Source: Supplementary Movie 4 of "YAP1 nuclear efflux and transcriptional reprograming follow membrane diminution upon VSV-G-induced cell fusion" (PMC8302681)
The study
The authors make cultured cells express the viral fusion protein VSV-G, then trigger fusion of neighbouring cells with a brief (5-10 s) wash in an isotonic, low-pH Fusion Buffer. They follow the cells afterwards to ask what fusion itself does to cell structure and behaviour, without signals from a tissue.

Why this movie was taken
It is part of the basic description of the fusion system. Human U2OS cells stably expressing lifeact-EGFP, a marker of filamentous actin (F-actin), were transfected with VSV-G and imaged live after the Fusion Buffer wash. Single panel, Zeiss LSM880 Airyscan microscope, 63x oil objective, with bleach correction (histogram matching). There is only one fluorescent marker, so the several colours do not show different proteins; they probably code depth in the cell, but the text available does not say. The printed clock runs from 0 to 59 min over 60 frames, about one per minute; whether 0 min is exactly the wash is not stated. Scale bar 10 µm.

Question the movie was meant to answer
What, if anything, happens to F-actin structures in neighbouring cells over the hour after fusion is triggered, where, and when?

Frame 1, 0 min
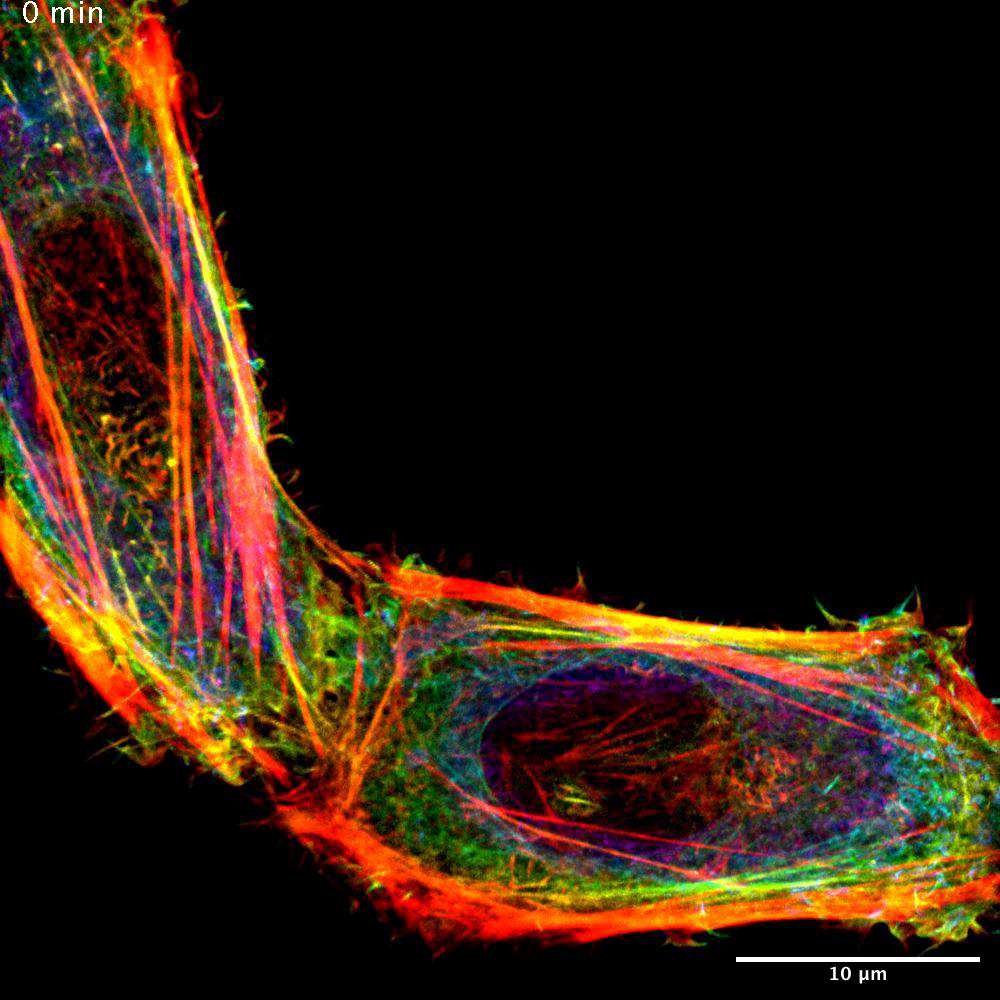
Two neighbouring U2OS cells meet end to end, each holding its shape with its own contractile actin skeleton. Lifeact-EGFP marks F-actin. Thick bundles line the free edges, straight stress fibres run along each cell's long axis, fine spikes project from the margins, and each nucleus shows as an oval poor in signal, crossed by thin fibres that probably lie above or below it. In adherent cells generally, myosin II pulls on such bundles and focal adhesions anchor their ends, so tension follows the cell's outline.

VSV-G adds a way to join these cells. From other work, acid makes it refold and insert its fusion loops into the facing membrane, opening pores that can widen until the cytoplasms are shared. The movie asks what two separately built actin networks do once that barrier is lost.

At present the networks still look distinct. The long fibres of the upper cell mostly stop near the contact, where a looser mesh with small gaps and a few short bundles converging on one edge of the junction separate the two systems. A thin bundle already skirts the inner corner between the cells. Because both cells carry the same marker and the membrane is unlabelled, this frame cannot say whether pores have already opened.

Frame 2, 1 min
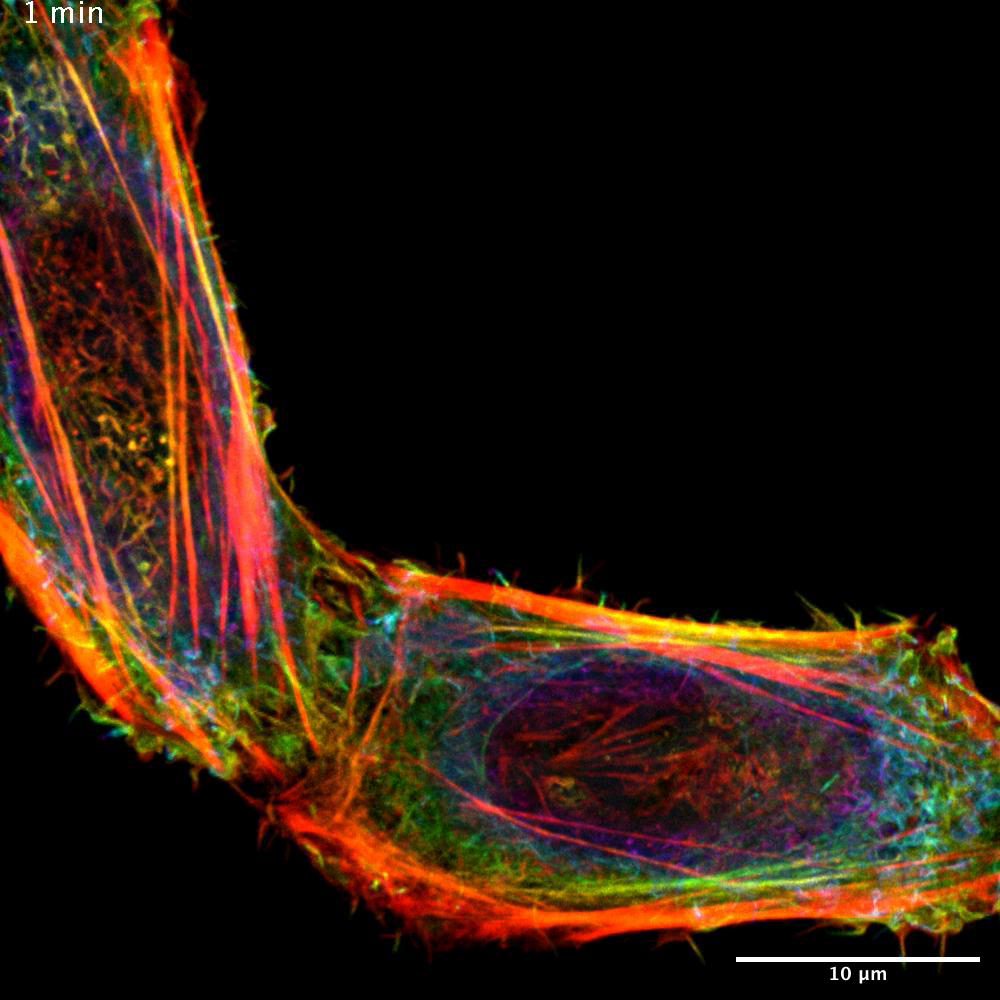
The actin of both cells is behaving on two timescales. The contractile framework holds: the stress fibres keep their courses and end near the contact as before, and the short bundles still converge at the outer edge of the junction. Their anchorage and tension have therefore not visibly collapsed.

The finer actin rebuilds within the minute. Marginal spikes are replaced or repositioned, small ruffles curl from the upper cell's free edges, and the short, curved filaments at its nucleus take a new pattern. If the signal is depth-coded, these filaments share the depth of the stress fibres, so they probably lie in the cortex beneath the nucleus. In other U2OS work, myosin pulses reorganise that ventral meshwork into thin bundles, mostly beneath the nucleus (PMC7877910). A small focus shift could add to the change here.

At the contact, the mesh has also rearranged, with its gaps reshaped near the inner corner. Because similar remodelling occurs far from the junction, it is probably ordinary turnover, perhaps with some response to the acid wash, and is not yet evidence of fusion. No long fibre has clearly crossed between the cells.

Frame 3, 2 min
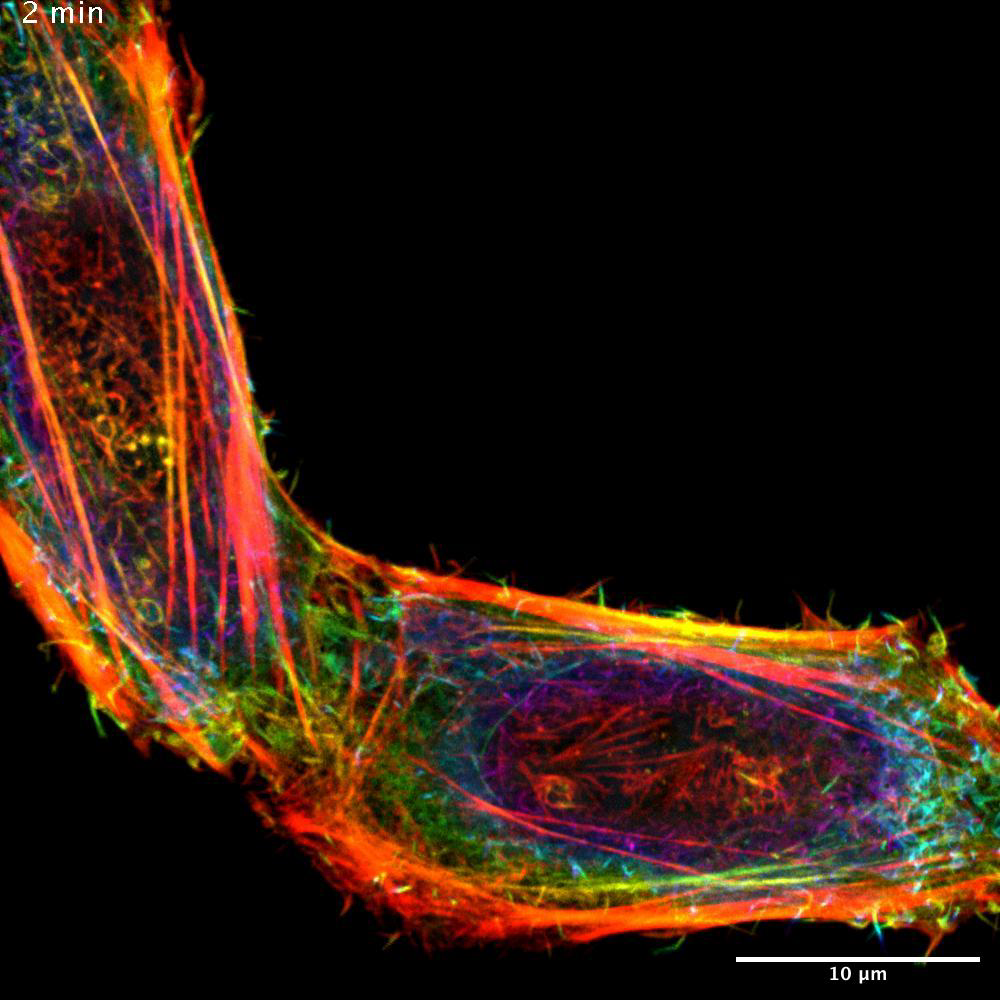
The contractile frameworks of both cells still hold, and the clearest hint of change lies at the inner corner of the contact. There, the thin bundle skirting the notch now looks smoother and more continuous with the lower cell's edge bundle, and the gaps beneath it are partly filled by fine filaments. Tension along a concave edge could gather cortical actin into such an arc, whether or not the cells have fused. One minute of change is too little to call it a trend.

The upper cell's stress fibres keep their courses and still end near the contact, so nothing shows the two systems pulling as one. Away from the junction, the fine actin keeps turning over: spikes are replaced, and an actin ring about 1 µm wide becomes distinct near the upper cell's contact end. It may be a coat around an internalised vesicle or a curled surface ruffle; lifeact alone cannot tell.

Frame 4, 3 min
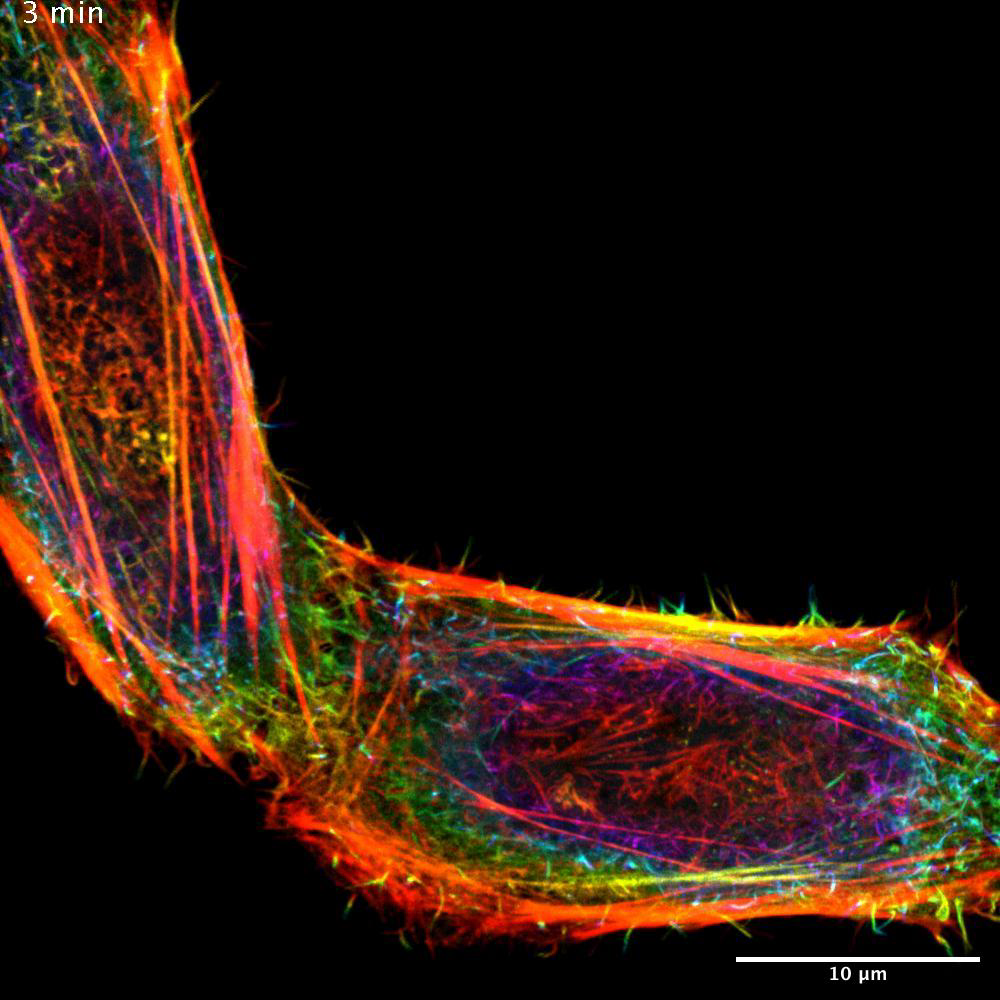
The two contractile frameworks still pull as separate systems, while the short-lived actin around them has turned over again. The upper cell's stress fibres keep their courses and endings, and the short bundles still converge at the outer edge of the junction.

The clearest change is loss of small actin rings. The one near the upper cell's contact end has faded to traces, and another at the lower cell's nucleus, visible as a loop since the start, is now an irregular patch. Lifetimes of a few minutes fit a closing ruffle or a coat shed from a new macropinosome, as in other cells. For the ring at the nucleus, a transient ventral actin ring is at least as likely, because if depth is coded it lies closer to the fibres beneath the nucleus than to the top surface. Curls at the upper nucleus have become a finer mesh, yet a cluster of bright puncta among them persists, so not all the small actin structures there turn over equally fast.

At the inner corner, the arc holds but new spikes project from it and small gaps remain beneath, weakening my earlier hint of progressive filling. Nothing yet points to fusion.

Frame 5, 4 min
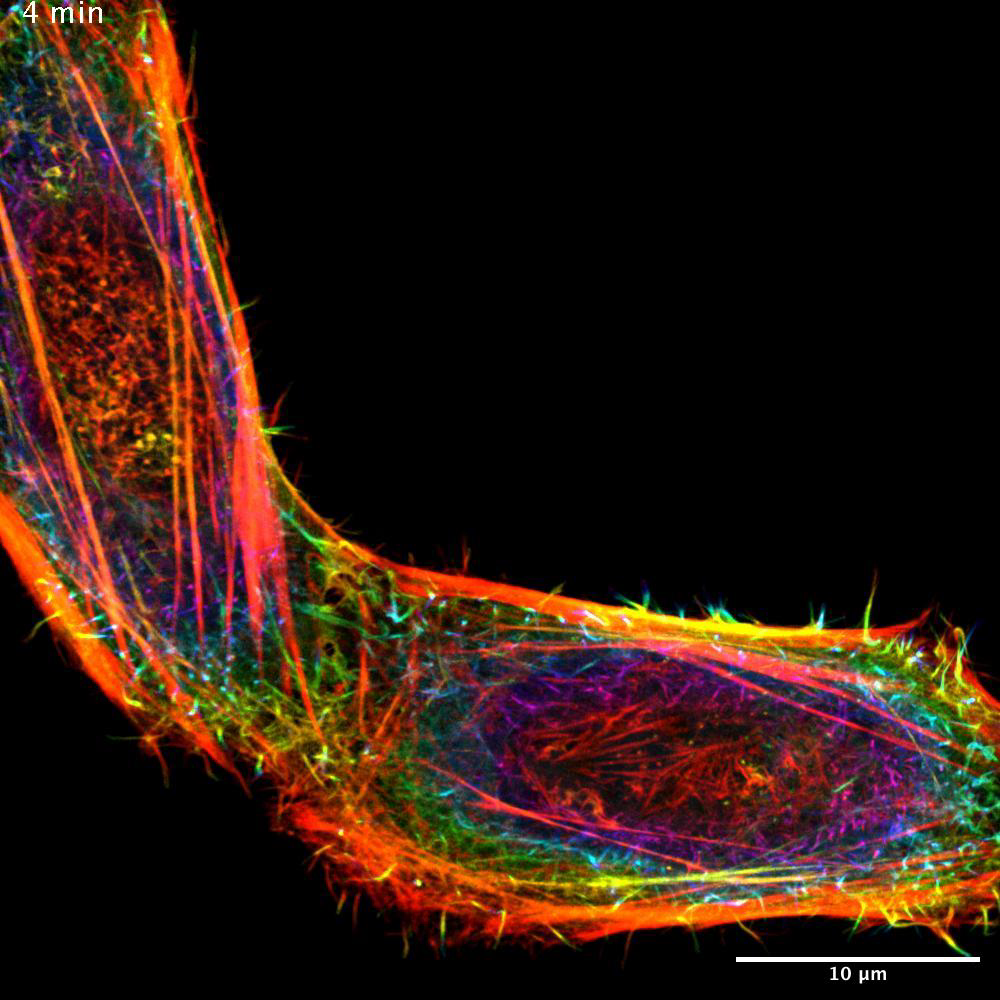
The actin between the two cells is gathering into coarser strands, while the contractile frameworks on either side stay put. Beneath the inner-corner arc, curved bundles now outline rounded gaps where the mesh was more diffuse. One strand runs from beside the upper cell's thick stress-fibre bundle to the corner, and another lies across the junction, roughly at right angles to the upper cell's fibres. Crosslinking and myosin pulling could bundle a loose mesh this way. The gaps could be vesicles, membrane folds or openings between interlocked cell edges. Without a membrane marker, I cannot say whether either strand spans both cells, so this is a place to watch rather than evidence of fusion.

Elsewhere turnover continues: the mesh at the upper nucleus has become shorter, more granular filaments, and actin is gathering into a tuft at the lower one, both probably near the ventral surface. The puncta within the upper mesh persist as discrete round spots, perhaps actin on longer-lived vesicles or ventral adhesive structures.

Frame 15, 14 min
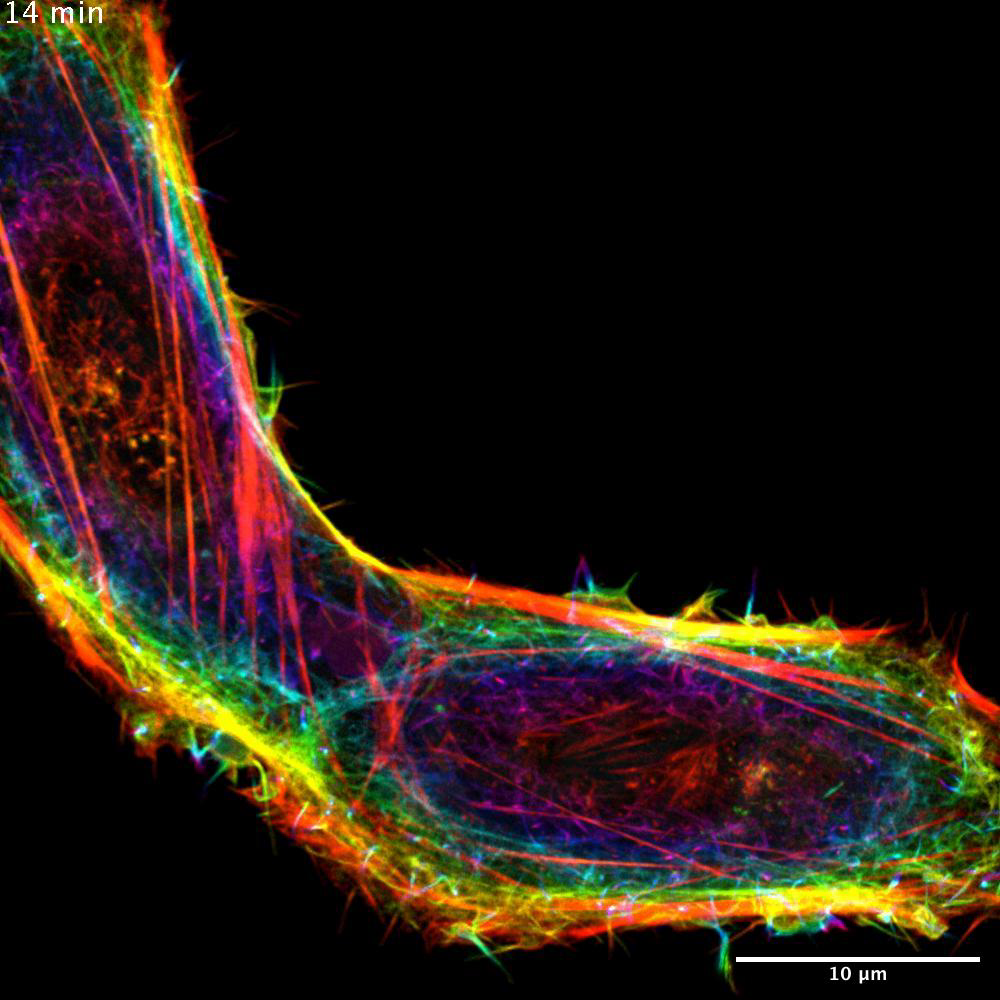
The two cells have probably fused: the boundary actin at their contact has been dismantled, while the contractile frameworks survive. The coarse strands and rounded gaps I flagged at 4 min broke up mainly between 5 and 9 min, leaving finer, sparser filaments. If the signal is depth-coded, the upper actin surface at the contact rose toward cell-body height in those same minutes, and the rise has begun to spread to the inner corner. Shared cytoplasm filling the valley between cells would do this; in another fused pair from this study, the cleft fills over about 10 min. The upper cell's far end also rises, though more gradually, so part of the change may be rounding of the whole cell. The stress fibres keep nearly the same depth, which argues against a focus shift.

The inner-corner arc is now a thin, smooth cable running into the lower cell's edge bundle. At the outer edge, the short converging bundles have drawn together into one compact bundle beside the lower nucleus, and a long band along the margin has taken their place. Continuous tension along a shared edge would produce this. A smooth, diffuse rounded patch at the contact's upper surface, enlarging from about 3 to 6 µm² between 10 and 14 min, may be a bleb-like bulge with little cortex, or a vacuole.

The upper stress fibres still end near the old contact, so integration is incomplete. Tightened adhesion could mimic some of this; only cytoplasm exchange would prove fusion.

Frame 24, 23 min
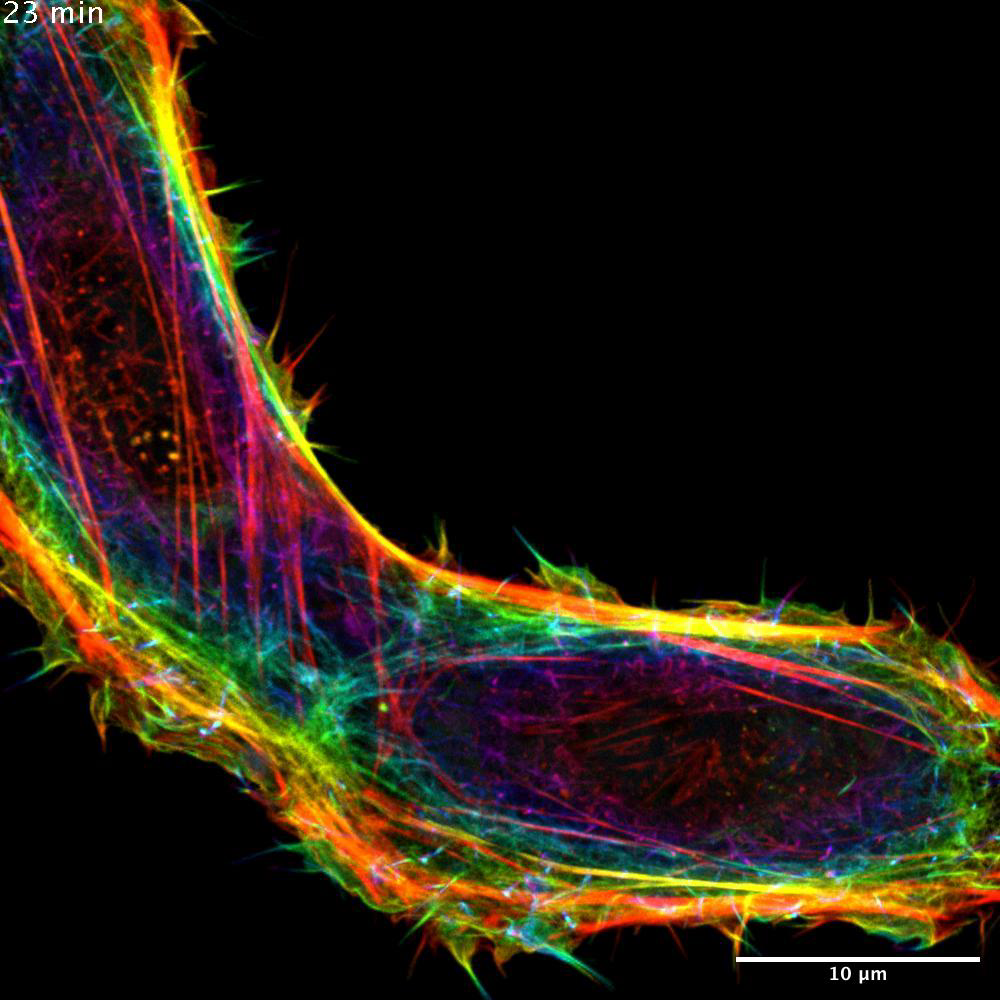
The joined outline is being remodelled as one edge, strengthening the case for fusion, while the internal fibre systems remain separate. The inner-corner cable has thickened and moved about 1 µm outward, rounding the notch. Myosin tension in a continuous cable, with cytoplasm or membrane filling in behind it, could do this; tightened adhesion remains possible. Beside it, the upper cell's compact stress-fibre bundle has splayed into thinner fibres, some reaching toward the cable, as though their load were being redistributed.

The outer edge behaves differently: its dense band has loosened into strands behind a ruffling, spiky sheet, so I should not read it as a stable shared tension cable. Filaments have gathered into a star-like mesh near that side, perhaps a remnant of the contact or a new actin-assembly site.

The smooth patch has shrunk to a trace, which favours a transient bulge over a stable vacuole. The upper fibres still end near the old contact, the bundle beside the lower nucleus persists, and neither nucleus has clearly moved.

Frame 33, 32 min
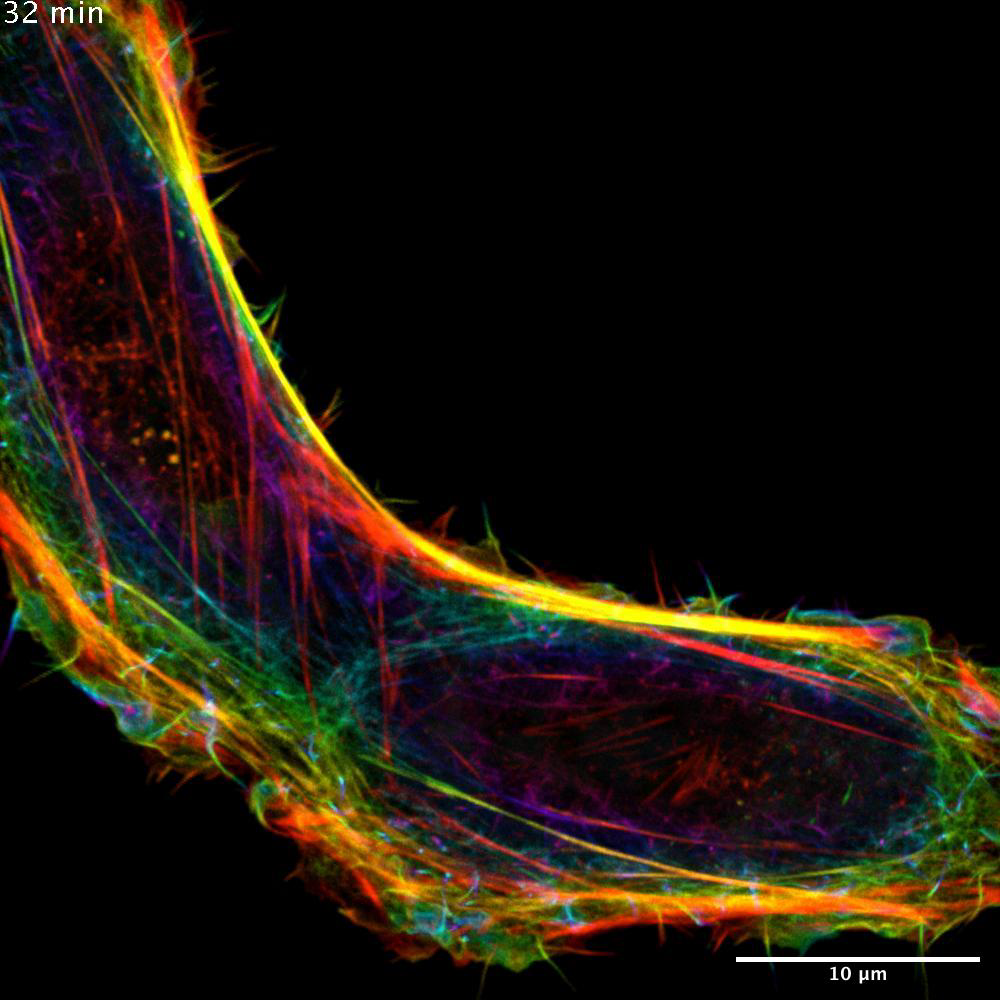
The two contractile systems are now beginning to join, mainly along the inner edge. The stress fibres that had splayed from the upper cell's compact bundle have gathered into a wedge that merges with the corner cable. The cable itself is smoother and more compact, running unbroken along both former cells, and the notch has moved outward by a little under 1 µm. Myosin probably draws nearby fibres into the cable, sharing load across the old boundary. I base this on shape and continuity, because histogram matching makes brightness unreliable.

The actin that set the halves apart is fading. The compact bundle curving around the lower nucleus has largely gone, as has the bright star-like mesh, so that mesh was transient. Near the outer side, fine fibres now lie more nearly parallel to the edge through the junction, while the margin keeps ruffling.

Several upper stress fibres still end near the old contact, one upright bundle remains beside the lower nucleus, and the nuclei have not clearly approached. Integration is therefore partial, and strong adhesion alone is now a less likely explanation.

